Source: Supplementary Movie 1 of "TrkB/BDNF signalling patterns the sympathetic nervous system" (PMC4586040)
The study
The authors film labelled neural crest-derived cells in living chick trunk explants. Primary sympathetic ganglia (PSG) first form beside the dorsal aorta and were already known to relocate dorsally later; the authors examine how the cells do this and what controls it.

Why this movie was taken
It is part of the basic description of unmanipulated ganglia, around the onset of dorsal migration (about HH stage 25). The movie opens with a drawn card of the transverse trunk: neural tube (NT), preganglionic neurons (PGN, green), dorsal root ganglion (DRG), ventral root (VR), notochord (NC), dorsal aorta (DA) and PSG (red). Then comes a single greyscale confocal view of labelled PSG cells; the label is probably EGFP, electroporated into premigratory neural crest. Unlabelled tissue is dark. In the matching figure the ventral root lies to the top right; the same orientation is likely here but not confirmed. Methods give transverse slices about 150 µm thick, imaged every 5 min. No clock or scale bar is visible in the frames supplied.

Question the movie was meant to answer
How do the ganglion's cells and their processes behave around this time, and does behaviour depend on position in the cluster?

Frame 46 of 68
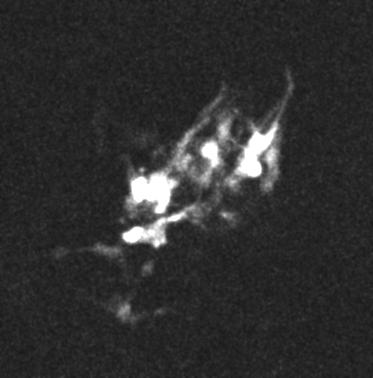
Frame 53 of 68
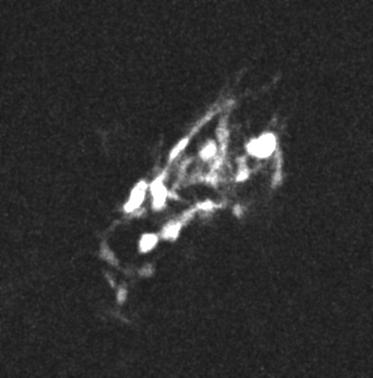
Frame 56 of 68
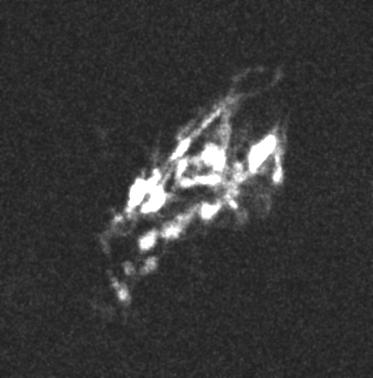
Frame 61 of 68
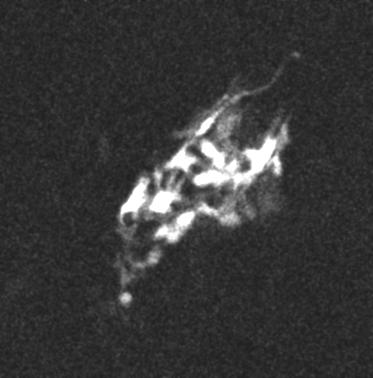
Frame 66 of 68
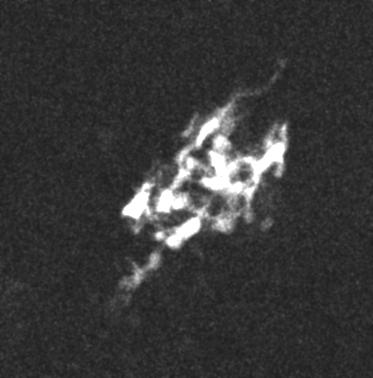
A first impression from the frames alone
A second cell's branch moves into the lost leader's territory as the leader rounds. Seen: the leader's long process is present at frame 50 and lost by 52. At 52-53 a fine branch from the flank-side process crosses toward the same region, and by 58-62 its tip lies near or slightly beyond the old leader tip. Of two branches, only this one is kept. The leader re-elongates but does not rebuild a comparable process. Inference: this could be a role handover, by release of lateral inhibition between protrusive cells or by the second cell following a trail or remnant the leader left. The notes record both events but not their match in place and time.

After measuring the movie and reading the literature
A neighbour's branch appears before the leader retracts
In one filmed chick sympathetic ganglion, the front cell abruptly lost its long process and another process came to occupy that space (one event), but a faint line along the newcomer's path was already visible one frame before the loss, so the footage does not show that the loss triggered it.

The ganglion in this movie faces the ventral root with two kinds of long process: one from a bright front cell and one running up the left flank. The first reader proposed that when the front cell lost its process, a branch from the flank took over its territory. This rests on one event in one ganglion, with one label. Ownership, depth and cause cannot be tested here.

The events are real. The leader's process was long to frame 48, shortening by 49, and gone by 51, one frame earlier than stated. The cell body rounded and re-elongated without rebuilding a comparable process. Two fine branches came from the flank side; the upper one faded by about 60 and the lower persisted. By 60 the kept tip lay about 6 µm beyond the leader's last full position (scale estimated). The gain step at 54 and one-pixel drift do not explain this.

The order does not support the inference. The middle and distal parts of the kept branch's path are above background at frame 50 (6.2 and 4.2 SD, 0 of 600 background copies as high), while the leader's process still stands. The distal part was at background in all ten preceding frames measured. Evidence against my own reading: this line is faint, is not connected to the flank process until 52, dips in its middle part at 51, and most of its extension follows the loss. Retraction and growth therefore overlap; full loss did not clearly come first.

The best account, inferred, is ordinary turnover of processes sharing a target. Two of three long-process losses here had no evident takeover. In Movie 4 two long processes coexist and converge on the root. No clear handover was seen in four other movies read by eye. Contact-triggered collapse is possible but untested: no touch is resolved and shortening began before the line was detected. Mitotic rounding cannot be excluded, because bodies are saturated.

The passages read do not discuss the exchange. Yet Figure 1b,c places the same asterisk by the leader's process at the start and by the flank-side branch at 3.5 h, so a reader could take two processes for one. That is the most useful point here. The nearest opened paper reports rapid replacement of front cells in cranial crest (PMC4893160); contact-suppressed protrusion and Notch-based leader allocation are also known in crest. What is new is one weak case in a sympathetic ganglion.

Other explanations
1. Release of lateral inhibition by leader loss: about 7%. For: most brightening and extension follow frame 51. Against: line at 50 precedes loss; coexisting processes in Movie 4; minutes are short for transcriptional signalling (established knowledge). Release starting with the first shortening at 49 is not excluded.
2. Trail or remnant: about 5%. For: tip ends near the old leader tip. Against: approach is from the side at y 82-95, and the shaft path is dark after 51. An unlabelled trail cannot be seen.
3. Contact-associated collapse: about 12%. For: line tip about 14 px (8 µm) from the leader process at 50, full loss by 51. Against: leader shortening began by 49, when distal signal was 0.9 SD; no touch resolved.
4. Mitotic rounding of the leader: about 8%. For: smooth rounding 52-54. Against: no furrow or two daughters seen to 61; clipping hides nuclei.
5. The line at 50-51 is a side filopodium or piece of the leader's process, later joined to the flank process: about 8%. For: not connected to the flank process at 50-51. Against: a dim gap also separates it from the leader at 50, and it is joined to the flank process at 52 and in later frames. Projection hides depth.
6. Drift or gain-step artefact: rejected; gain step is at 54, drift about 1 px.

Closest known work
Nearest opened: PMC4893160 (passages): cranial crest front cells are constantly replaced, and after ablation followers repolarise within 5 min; zebrafish trunk leaders mostly keep position and stall before division. Same: front role passes to another cell. Differs: cell bodies in migrating streams. Left as new: only that in one sympathetic ganglion the front long process at the end belongs, as far as can be traced, to a different process from the one at the start.
PMC4586040 (source, opened in part): same ganglion; root-directed protrusions and collapse of wandering cells; no process replacement in passages read.
PMC9129880 (passages): Notch lateral inhibition and overtaking in zebrafish trunk crest; different species, stage and measure.
PMC2913244 (passages): N-cadherin contact inhibits protrusion, Sdf1 stabilises free-edge protrusions, protrusions collapse within groups (Xenopus). Closest to rival 3.
Abstracts only: PMC3877381, PMC4552721 (contact-induced collapse or repolarisation in crest); PMC4654812, PMC4961802 (vessel tip-cell overtaking or competition).

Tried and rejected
Drift, repeated frames and gain step: not the cause. Background control line mostly 1-2 SD with one 3.2 at frame 50, so the 600-copy null was also read; that null is in empty field only. Threshold tip tracking broke at 50-51, 56-57 and 61-63, and by failing at 50-51 it does not support a connected branch then. The proximal piece was dropped as timing evidence because it is raised from 42. Division of the leader: none resolved. Takeover in Movies 2, 3, 4, 10: none clear by eye. Not tested: depth, ownership, cause.

